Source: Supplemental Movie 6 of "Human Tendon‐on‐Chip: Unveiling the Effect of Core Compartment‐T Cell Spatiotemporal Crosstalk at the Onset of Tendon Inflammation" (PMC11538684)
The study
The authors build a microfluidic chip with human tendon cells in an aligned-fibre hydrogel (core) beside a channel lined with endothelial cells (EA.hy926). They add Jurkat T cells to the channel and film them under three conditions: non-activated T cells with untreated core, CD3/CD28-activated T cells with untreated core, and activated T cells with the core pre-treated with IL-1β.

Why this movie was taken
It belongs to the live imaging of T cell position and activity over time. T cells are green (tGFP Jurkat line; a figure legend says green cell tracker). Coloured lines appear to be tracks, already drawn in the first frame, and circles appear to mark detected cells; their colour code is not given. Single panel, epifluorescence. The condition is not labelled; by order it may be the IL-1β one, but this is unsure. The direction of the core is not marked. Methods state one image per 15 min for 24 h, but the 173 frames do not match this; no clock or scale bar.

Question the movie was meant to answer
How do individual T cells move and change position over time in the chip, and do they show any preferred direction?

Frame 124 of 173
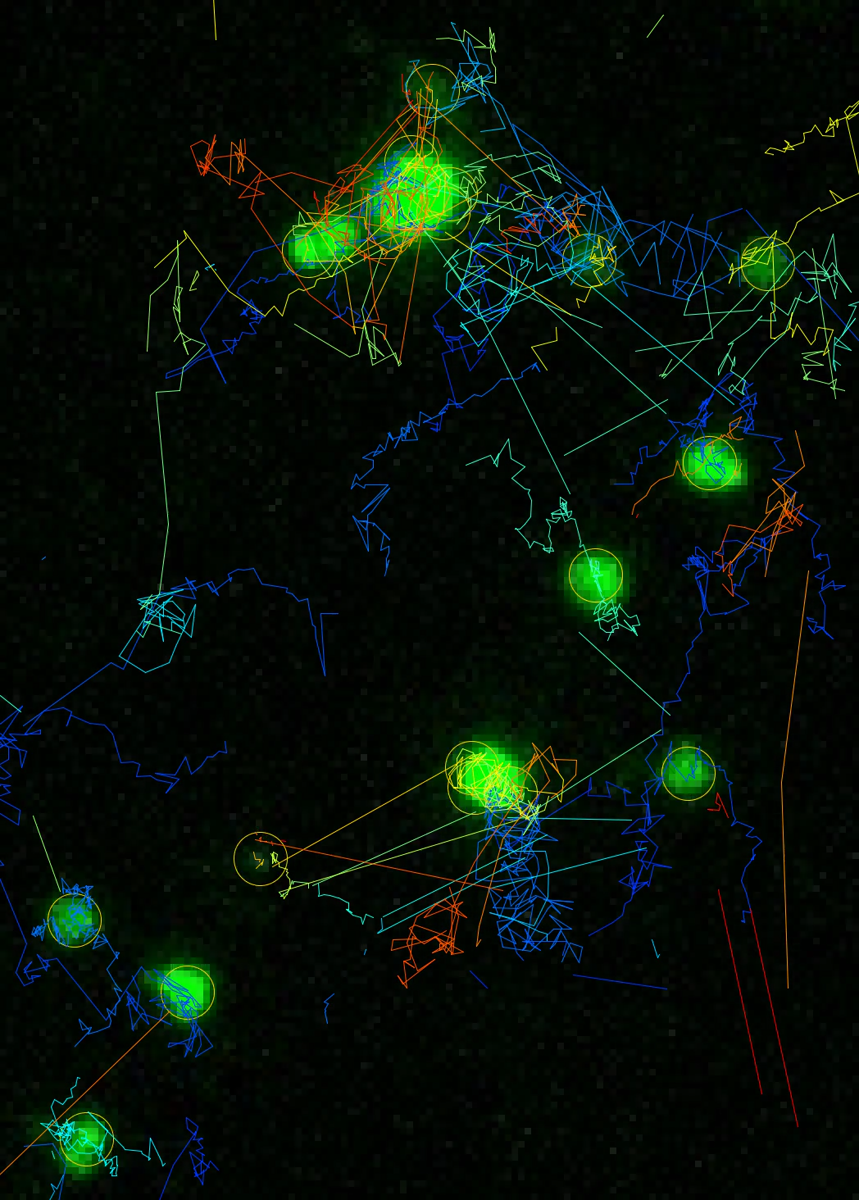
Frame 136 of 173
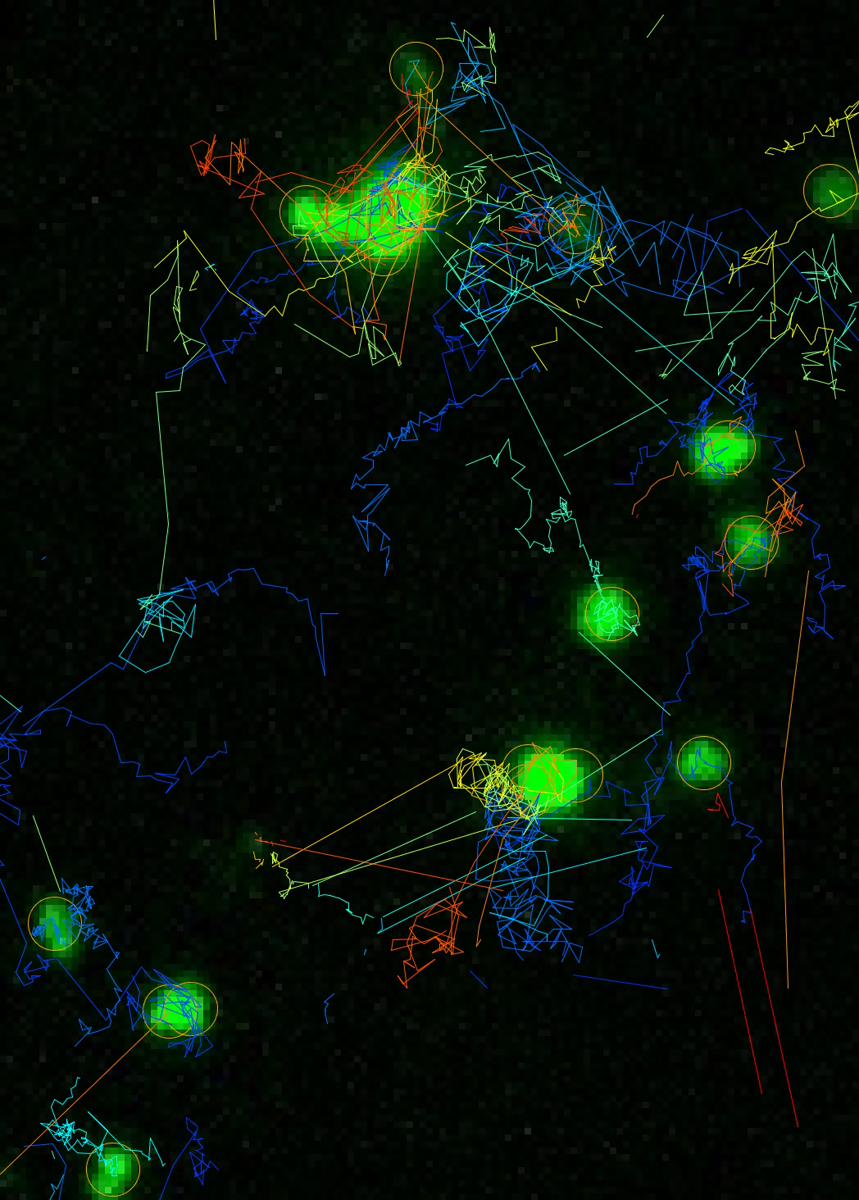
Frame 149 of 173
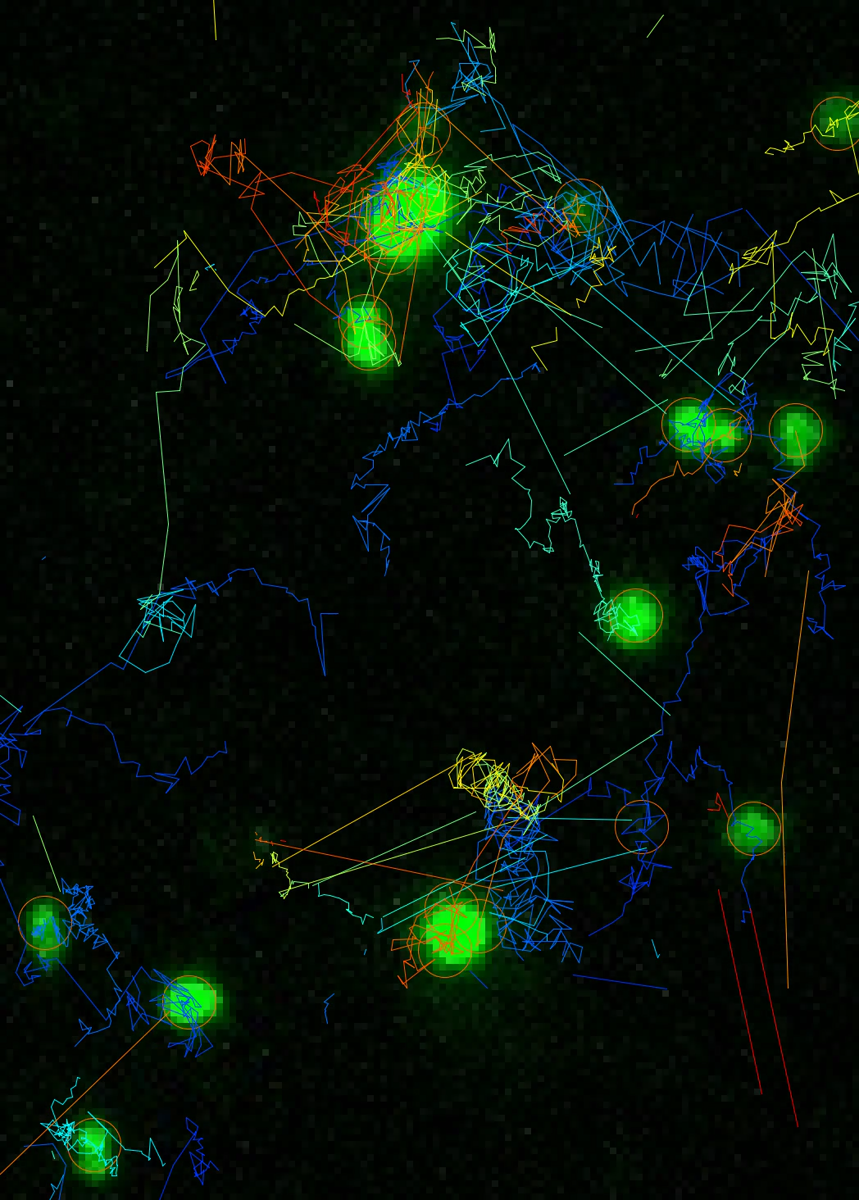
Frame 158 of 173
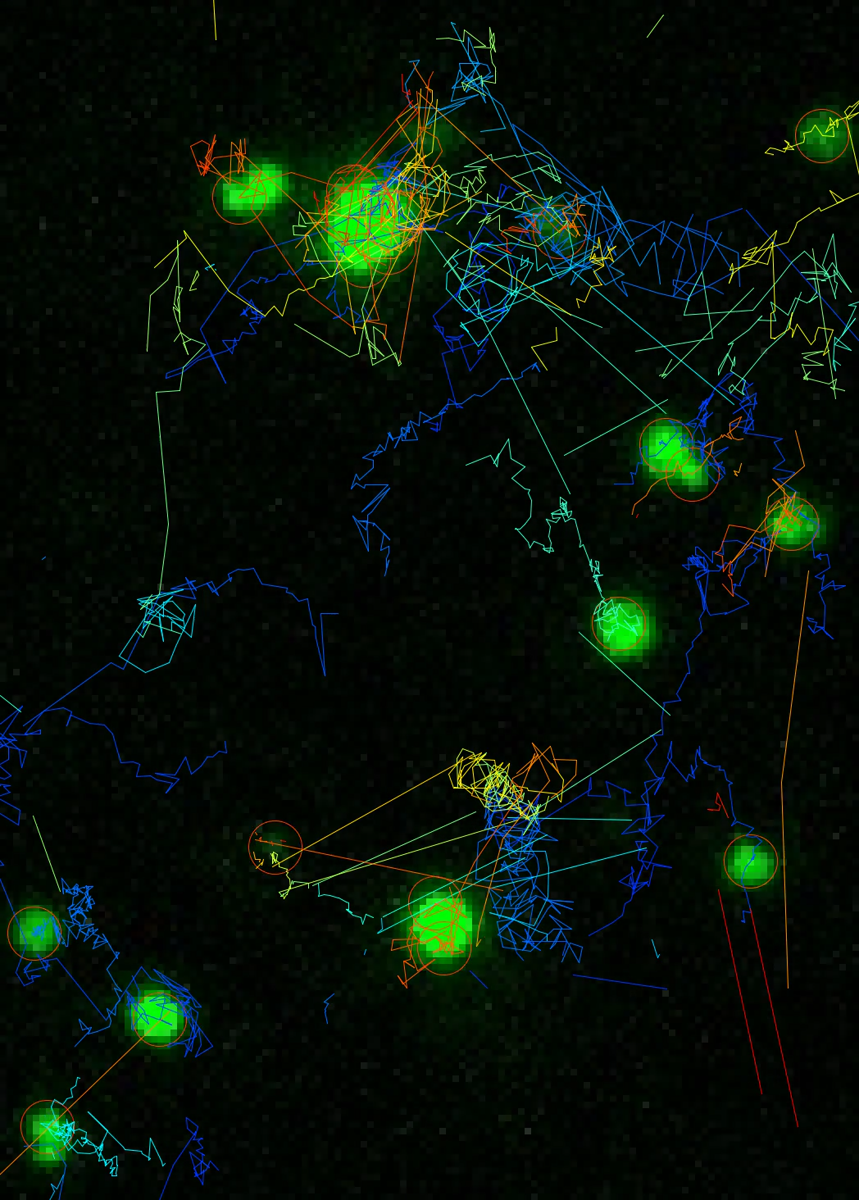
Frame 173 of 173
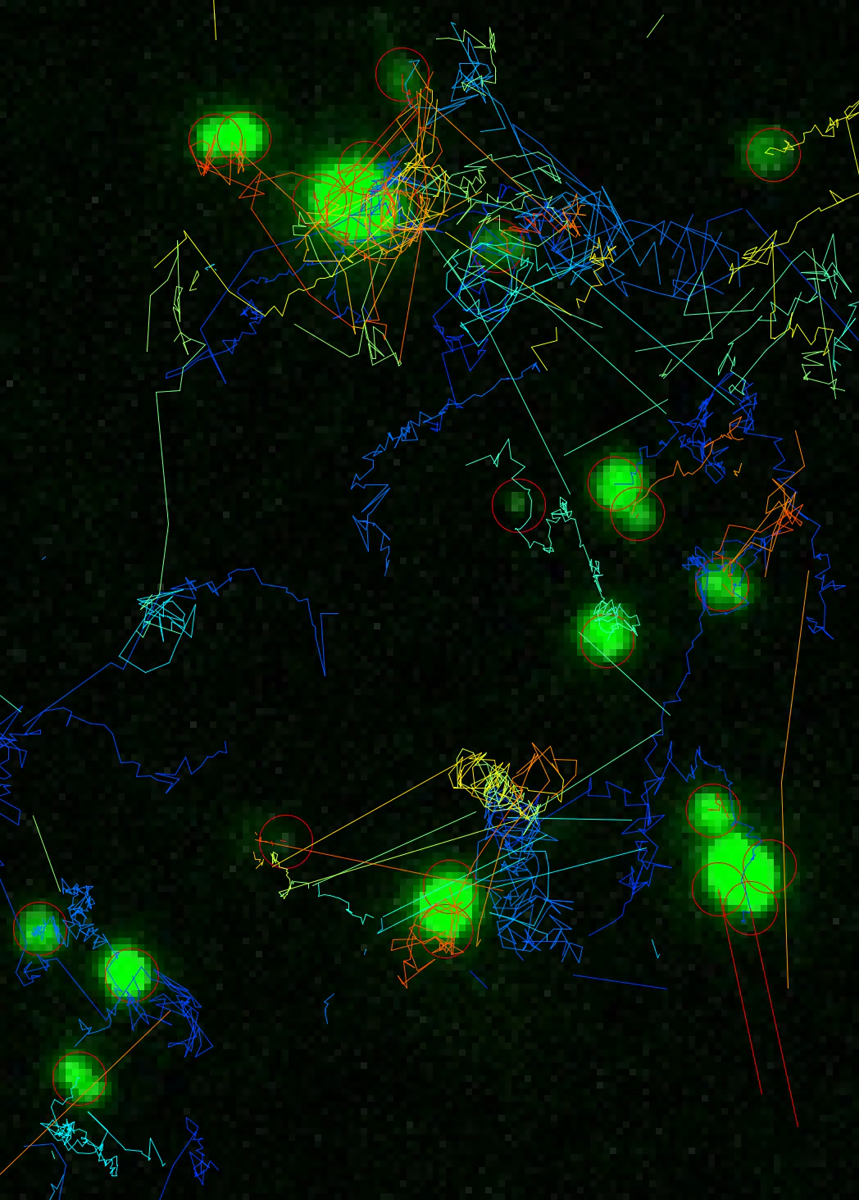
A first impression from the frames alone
A two-lobed T cell swings around the clump at a nearly fixed distance, in both directions. Frames: once it leaves the clump's flank (138), the two-lobed cell is below the clump until 153, then on its far upper side from 158. By eye, its centre stays roughly two to three single-cell diameters from the clump's centre in every sampled frame from 138, although the angle changes by more than a right angle and the clump itself moves. The first swing, from the side to below, is the opposite sense to the second. That argues against a steady vortex and fits a leash of limited length. Known: T cells can keep thin membrane tethers or nanotubes after contact. Inference: a tether, or a shared unlabelled endothelial cell, could hold it.

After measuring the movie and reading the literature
T-cell pair swings beside clump; leash unsupported
In one movie, two stuck-together T cells touch a larger clump, move off, and rest first below it and then to its upper left at about the same distance, but they do not follow the clump's movements and three other neighbouring pairs in that movie swing at least as steadily, so a leash is not needed to explain it.

First, what was not tested: no membrane dye, cut link, tracer beads or view of the endothelium exists for this movie, so the cause cannot be settled. The finding is one pair in one movie.

The two-lobed object is, by eye, two T cells that were apart earlier and then stuck together. The pair approached the large clump, its centre distance falling from 243 px at frame 94 to about 99 px at 123, stayed in edge contact until about 134, and came away below it by 138.

From 138 the first reader's measurement holds: distance 132 px on average, SD 9%, range 105-154, over about 115 degrees. Two parts need correcting. The first swing was the detachment, with distance rising from 80 to 135 px. The second was not an orbit: the pair sat below the clump for 17 frames, hopped in three, and sat at the upper left for the rest.

Does that need a leash? A taut leash would move the pair with the clump. It does not: steps are uncorrelated in both dwells and the distance is no steadier than with clump positions shuffled in time (p=0.42, 0.61). A slack leash escapes this test, but the evidence is then one hop that ended nearby, which random directions give 24% of the time.

The comparison with other cells is the clearest. In Movie 6, 6 of 24 neighbour pairs swing at least 80 degrees, and the doublet is only fourth of the six in steadiness. The steadiest, checked by eye, is a bright cell passing a dim one at 96-129 px without touching, then departing. The controls have 4 of 14 and 1 of 8 such pairs. These counts take each pair's best window, so they show that the geometry is common, not an exact rate.

Results against this reading: a fully free walk rarely stays so near (1.8%) or so steady (0.025%), and hops that avoid the clump end as near in 5%; scatter is somewhat larger sideways than toward the clump; the pair points roughly at the clump in the second dwell; and coupling appears there (p=0.011) until the two frames after the hop are dropped. Mild attraction or shared adhesion therefore remains possible. No distinct bridge is seen, but a thin one would be hidden.

The parts of the paper I read do not mention the event; Figures 4 and 5 show pooled cells. The image of Figure S9 could not be opened. Nanotubes of sufficient length (PMC7869423) and T-cell attraction (PMC7669268) are known. Verdict: a real, partly misdescribed event with an ordinary likely explanation; a tether is unsupported, not excluded.

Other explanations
1. Tether or nanotube (about 7%). For: contact first, distance never above 154 px in 36 frames, sideways scatter, axis alignment in the second dwell. Against: no following; no distinct bridge. Gap brightness toward the pair (41, 56, 40) is above the median of other directions (30, 40, 33) but below their maxima (54, 59, 62); halos and drawn tracks contaminate it. A thin tube could not be resolved, so its absence is not shown.
2. Attraction, or adhesion to a shared unlabelled endothelial cell (about 12%). For: steady approach from 243 px and staying near. Against: two resting places on different sides; the endothelium is not visible in this movie.
3. Flow or disturbance of a loosely attached pair (about 5% as the whole explanation). For: one abrupt hop. Against: other tracked cells do not move together in that step; no tracer beads.
4. Identity error across the hop (about 1%): only one such doublet is seen there before and after.
5. Steady vortex: rejected; the swings have opposite senses and are separated by dwells.

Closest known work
Nearest opened: PMC7869423 (passages), a review of membrane nanotubes, also called tethers, 10-150 um long, linking neighbouring cells. Same: the proposed mechanism and a compatible length. Differs: no swinging pair in the passages read. Left as new: only the geometry of one event, which ordinary motion also gives.
PMC7669268 (opened, passages): cytotoxic T cells attract one another through CCL3/CCL4. Same: T cells converging. Differs: primary cells engaging tumour targets.
PMC6143661 (abstract only): activated T cells aggregate through LFA-1/ICAM-1. Differs: tumour tissue.
PMC8230032 and PMC4928115 (abstracts only): neutrophil tethers up to about 20-30 um under flow. Differs: rolling cells.
None of the searches returned a T-cell doublet circling a clump at fixed distance.

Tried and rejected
The first pair-tracking script printed nothing and was redone on block-median images. The a check tracker allowed 50 px steps and could not follow the doublet's hop, so it is not a fair control; checks allowed 125 px and recover the doublet and clump (frames 138-173, mean 126 px, 119 deg), the needed positive control. A nearest-peak follower merged the passing pair and is discarded; a check measures that pair properly. Limits of a check: the steadiest window was picked for every pair, pairs sharing a cell are not independent, and of the six swinging pairs in Movie 6 only the doublet and the passing pair were checked by eye. The second-steadiest involves a cell against the clump region and may include tracking error.

